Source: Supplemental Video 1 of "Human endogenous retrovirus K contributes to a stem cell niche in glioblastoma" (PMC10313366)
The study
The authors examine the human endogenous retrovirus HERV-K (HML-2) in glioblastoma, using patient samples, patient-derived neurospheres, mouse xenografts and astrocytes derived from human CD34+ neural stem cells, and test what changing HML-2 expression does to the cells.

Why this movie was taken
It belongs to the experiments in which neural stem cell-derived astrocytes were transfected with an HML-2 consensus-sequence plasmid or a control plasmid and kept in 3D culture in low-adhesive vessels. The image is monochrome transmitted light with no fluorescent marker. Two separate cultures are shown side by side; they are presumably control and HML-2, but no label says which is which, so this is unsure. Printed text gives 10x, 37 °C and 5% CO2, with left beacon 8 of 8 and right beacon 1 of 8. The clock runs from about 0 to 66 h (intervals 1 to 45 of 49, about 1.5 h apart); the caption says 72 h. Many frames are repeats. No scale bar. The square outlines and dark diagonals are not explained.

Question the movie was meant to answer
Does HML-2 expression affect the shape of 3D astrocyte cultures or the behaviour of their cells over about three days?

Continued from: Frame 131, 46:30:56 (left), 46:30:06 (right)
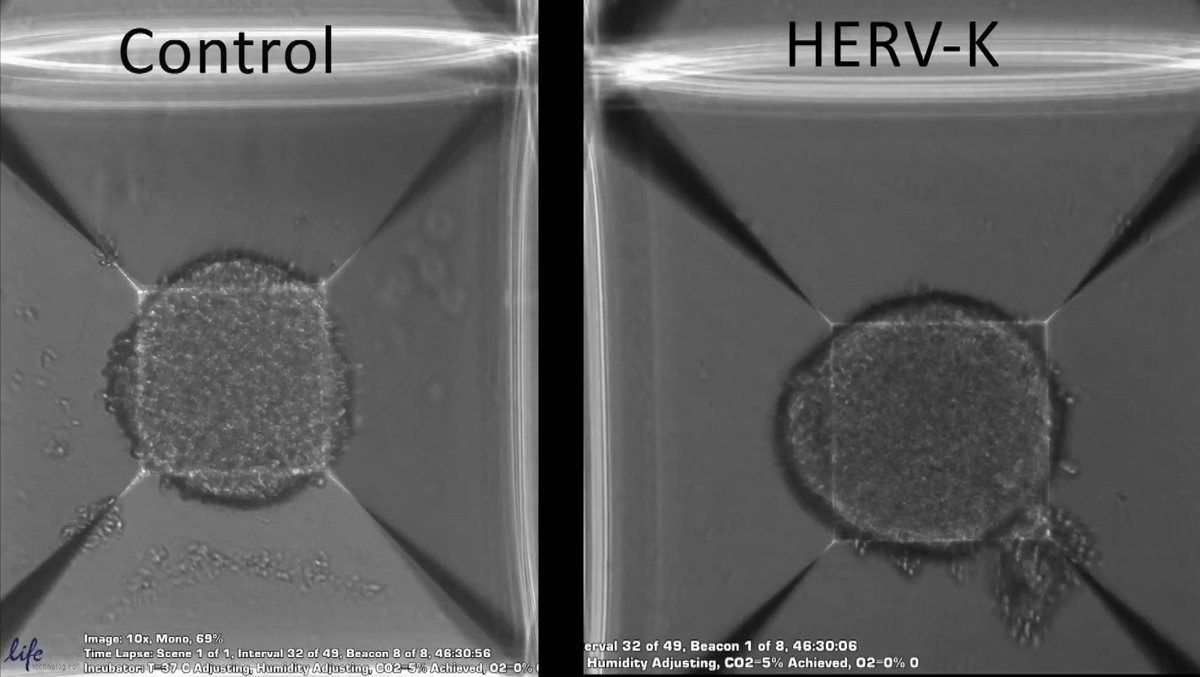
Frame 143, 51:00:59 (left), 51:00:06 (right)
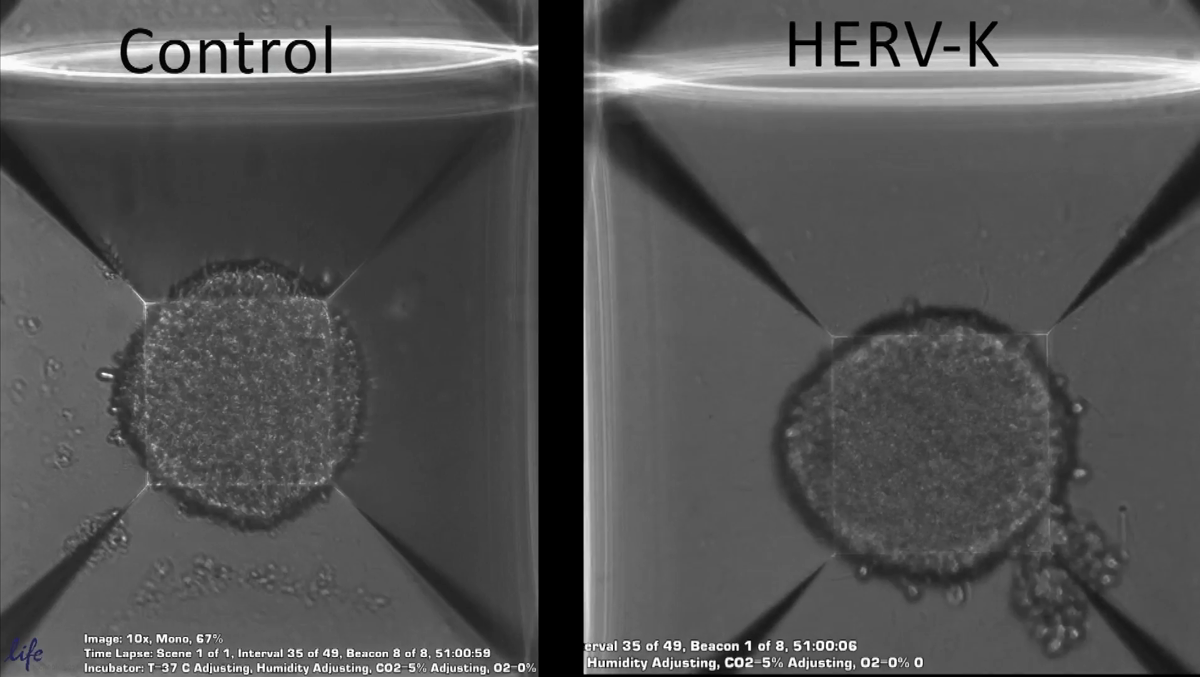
The HERV-K astrocytes keep a round, dense core with the side cluster attached at the floor corner. The cluster moves up the flank at 49.5 h and back down the lower slope by 51 h, alongside smaller shifts of the core. The recent turning is therefore better read as back-and-forth rocking than as one-way rotation. Both lobes still straddle the corner seam as the cluster moves, so optical division by the two slopes looks likelier than the clump splitting. In sharper focus its cells remain separate, rounded units with gaps between them, so they have not compacted as the core has.

More small rounded cells stud the HERV-K rim from 48 h, now on its upper and outer flanks too. They may be weakly held, dividing or dying cells, though sharper focus probably reveals some.

The control stays compact with a scalloped fringe, and by 51 h a few isolated cells stand out on one flank. Surface buds thus occur in both cultures; only the cluster sets HERV-K apart. Both cores continue their slow widening, to about 1.34 floor widths in HERV-K and 1.42 in the control, so whatever drives it, growth or flattening, does not depend on HML-2.

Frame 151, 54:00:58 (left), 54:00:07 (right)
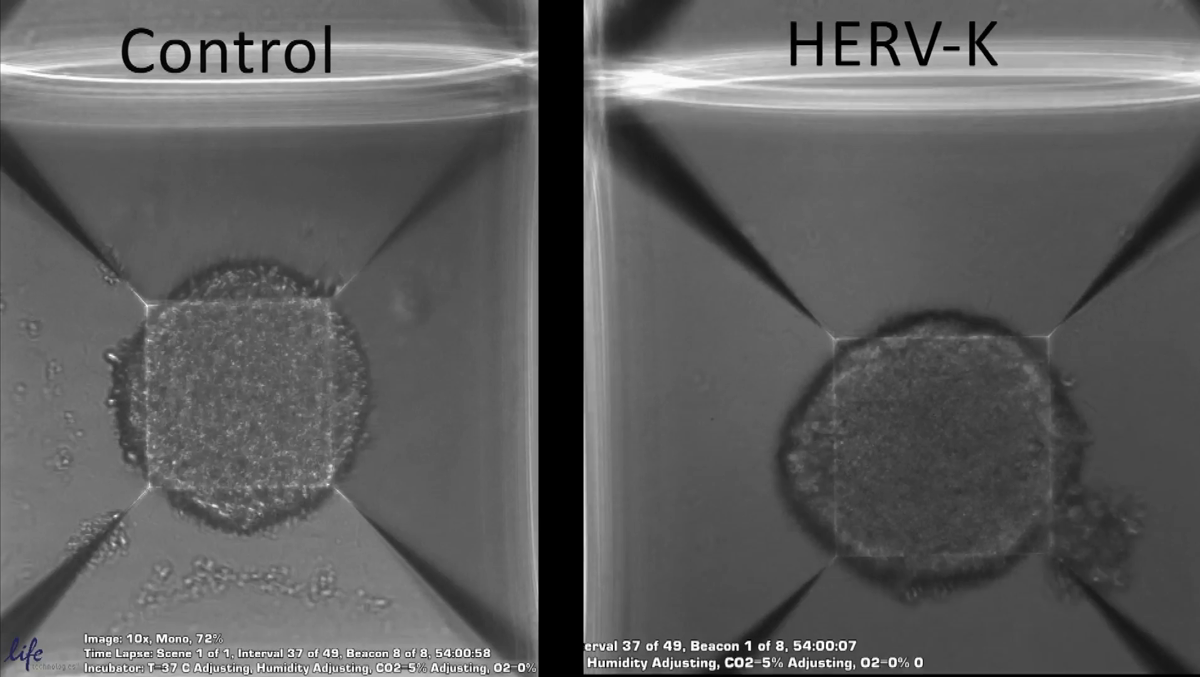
The HERV-K astrocytes keep their side cluster attached while it swings from the floor corner back up the flank, in steps through 52.5 and 54 h. The core moves only slightly the other way, so a small rotation of the whole aggregate, or bending at the cluster's junction, fits better than sliding. With most of the cluster now on one slope, it reads as a single clump. This strengthens the view that the slope edges, not cell separation, made the earlier two lobes.

The cluster also looks shorter and lies closer to the core. Its cells may be drawing together, but the view is softer at 54 h, which also hides rim buds and cell boundaries, so neither compaction nor incorporation of buds can be claimed. It still projects beyond the core, so it has not merged.

The control astrocytes remain a compact mass with the same scalloped fringe and a few cells on one flank. Its outlying cells are still unrecruited, so it shows little change beyond a slight shift.

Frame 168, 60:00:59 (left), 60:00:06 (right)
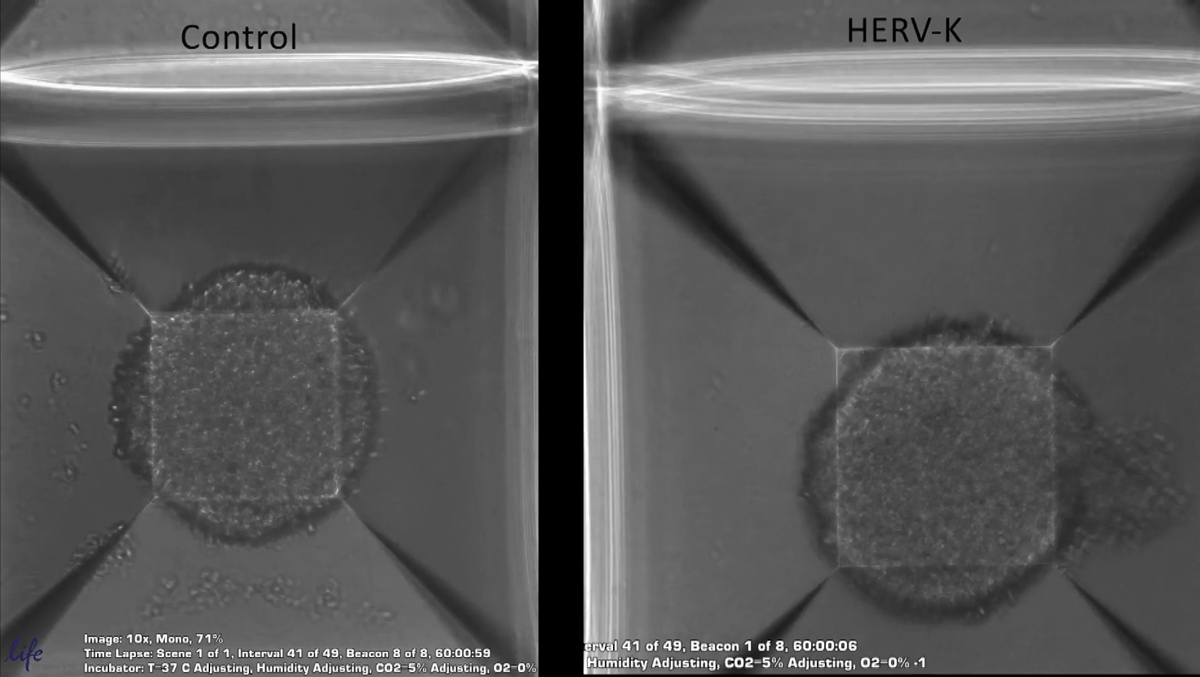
The HERV-K astrocytes keep their side cluster attached, but it opens from a rounded clump into a longer, broader fan. The cluster is still low on the flank beside the floor corner at 57 h and stays fairly compact there. It edges up and outward at 58.5 h, and reaches mid-flank, most extended, only at 60 h. This weakens my idea that its cells were drawing together: the shorter form was temporary. A loosely bound group could flop or turn to present its broad side as the aggregate rocks. The core does shift down the floor, then partly back and toward the cluster, and its surface pattern turns with the cluster in the last interval. Cells spreading or dividing remain possible, but softer focus and the sloping wall may exaggerate the width and blur any boundary with the core, so the broad contact is not evidence of fusion.

The control astrocytes remain compact, with a low fringe on which a few protruding cells shift or disappear. Their outlying clumps are still unrecruited, and no comparable cluster forms. Both cores are slightly wider again by 60 h, about 1.4 floor widths in HERV-K and 1.5 in the control.

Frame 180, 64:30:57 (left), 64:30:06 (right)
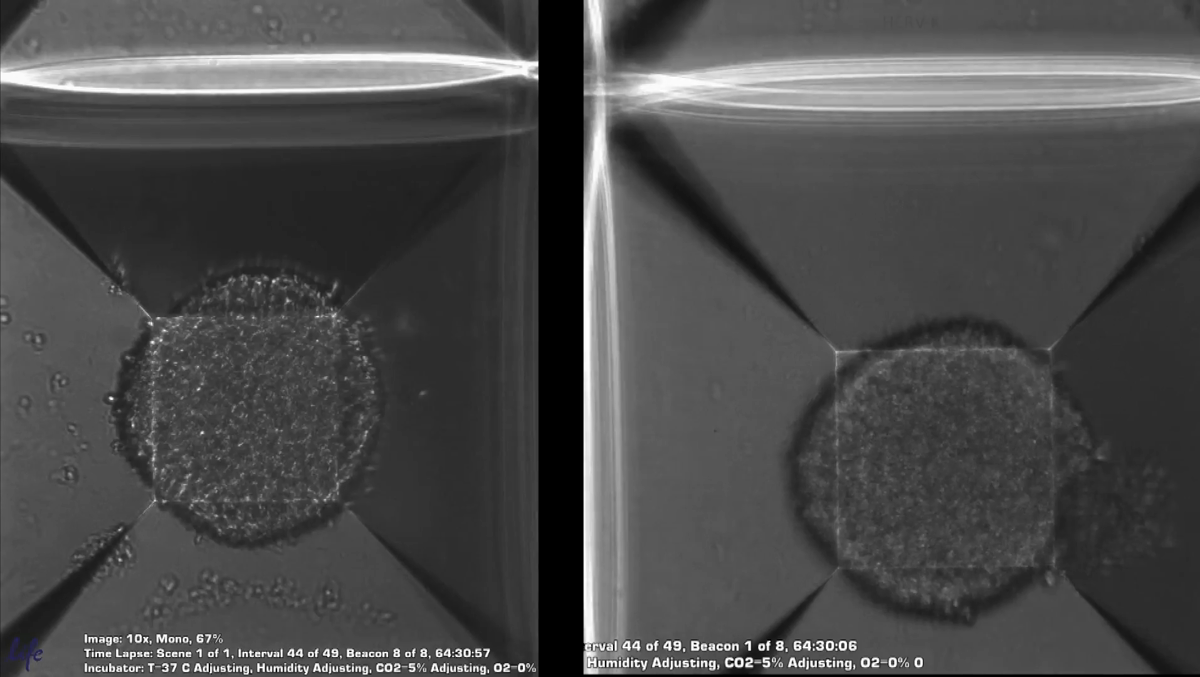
The HERV-K astrocytes keep their side cluster attached, and the broad fan at 60 h proves temporary. By 61.5 h the cluster has swung down to the low flank, just above the floor corner, as a rounder clump with a notch against the core. The core's surface pattern probably turns in the same direction. The cluster stays there at 63 h and edges only slightly up the flank at 64.5 h. One quick reversal followed by little movement fits a loosely bound group turning as the aggregate rocks, and weakens spreading or division as the cause of the fan's shape. The notch also shows that the broad contact at 60 h was not fusion. The darkened slope now hides the cluster's cell boundaries, so its cells' health and exact size cannot be judged.

The HERV-K core stays dense and round, with small buds still on its lower rim. The control also stays compact at a similar width. Its fringe cells stand out more from 63 h, but its outlying cells sharpen too, so focus probably explains much of this. Those cells remain unrecruited.

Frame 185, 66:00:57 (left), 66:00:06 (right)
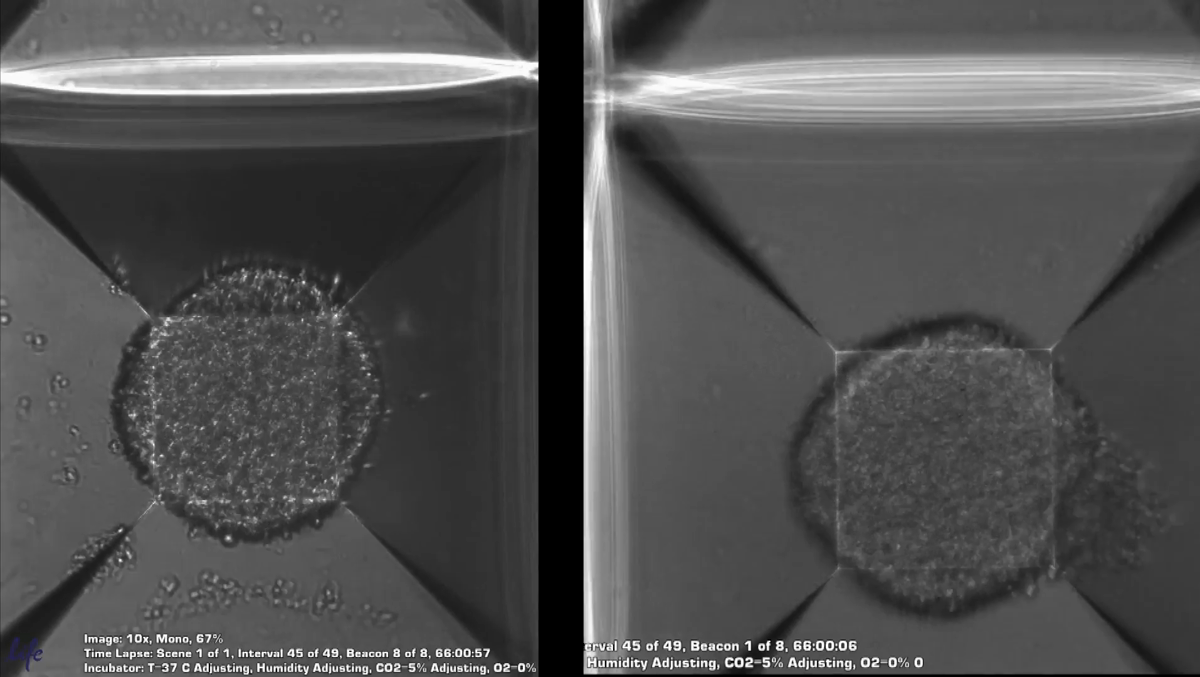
The HERV-K astrocytes still hold their side cluster on the lower flank at 66 h. The cluster has moved only slightly up and toward the core, and it now looks broader where they meet. Earlier broad contacts reversed within an interval or two, so this is not evidence of fusion. The core edges up the floor, a prominent bud disappears from its lower rim and a small one appears near its upper edge. A slight roll of the aggregate would explain these changes together, though those cells could have shed or joined the surface.

The control also shifts up a little and stays compact. Its side rim looks smoother while small buds appear below, again consistent with slight rolling; its outlying clumps remain unrecruited.

Over 66 h, both cores stay cohesive, and the lasting difference is the HERV-K cluster's incomplete integration. HML-2 might alter adhesion or contractility this way, but one aggregate per condition, with unequal starting cells, cannot establish that or separate it from division or death.

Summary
Astrocytes on a low-adhesive surface hold mainly to each other, so each culture behaves as one cohesive aggregate resting loosely in a probably pyramid-shaped microwell. In other spheroids, cadherin contacts and cortical tension produce this rounding. Both aggregates were already formed at 0 h and moved over their floors as whole units throughout, sliding and rocking. The HERV-K aggregate gained a small knob by 12 h, which enlarged to a loose cluster of distinct rounded cells by about 25 h and lengthened by 37.5 h. The cluster swung from the upper corner down to the lower floor corner between 30 and 45 h and was back on the flank from 54 h, staying attached without rounding into the core. Its swings usually matched turning of the core's own surface, so the whole aggregate was probably rotating. The control formed no comparable cluster. Many of its outlying cells were never recruited, whereas loose cells on the HERV-K floor were largely gone where that floor was later bared.

The two panels are printed at different magnifications, but the wells are nearly equal in size. Measured against its own floor, each core widened steadily by nearly 40%: control from about 1.1 to 1.5 floor widths, HERV-K from about 1.0 to 1.4. Growth, flattening or loosening could explain this.

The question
Partly. The HERV-K aggregate differs in shape: a side cluster appears at 12 h, is unmistakable at 39 h and persists at 54 and 66 h, while the control stays a single rounded mass. Some HERV-K cells therefore remained incompletely integrated, consistent with altered adhesion or contractility; other work ties HML-2 Env to cell-cell adhesion through CD98HC and mTOR signalling (PMC9504571). The movie's caption reports satellitosis, presumably meaning this cluster. In brain tumours that word describes tumour cells gathering around neurons and vessels (PMC7763100), neither of which is identified here. Core cohesion, movement and widening were similar in both. The movie does not establish that HML-2 is the cause: it shows one aggregate per condition, loose cells were distributed differently from 0 h, and no marker reports expression, division or death. It also stops at 66 h, short of the captioned 72 h.

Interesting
Both cores widen by nearly the same fraction. If they stayed spherical, this would be about 2.5-fold or more in volume, a large gain for cells meant to be astrocytes; flattening would need no growth at all. The widening is certain, its cause a guess, and there is no reliable sign that the cores transmit more light. Side-view or light-sheet volume, with EdU labelling, would separate these.

The HERV-K cluster stays attached for over 50 h without compacting. Its cells may have weaker cadherin adhesion or lower tension than the core, or may be dying. In mixed aggregates elsewhere, such differences sort cell types by surface tension, the lower-tension cells spreading around the others (PMC10403547); here the cluster stays on one side instead. Attachment is well supported, the mechanism is a guess. Staining for HML-2 Env, cadherins, phospho-myosin and cleaved caspase-3 across many aggregates would test it, with HML-2 knockdown as rescue.

The control's outlying cells form coarser clumps but stay on the slopes. They may stick locally to each other or to the wall, or be dead. Persistence is clear; clumping is moderately sure, given focus changes. Viability dye and single-cell tracking would help.

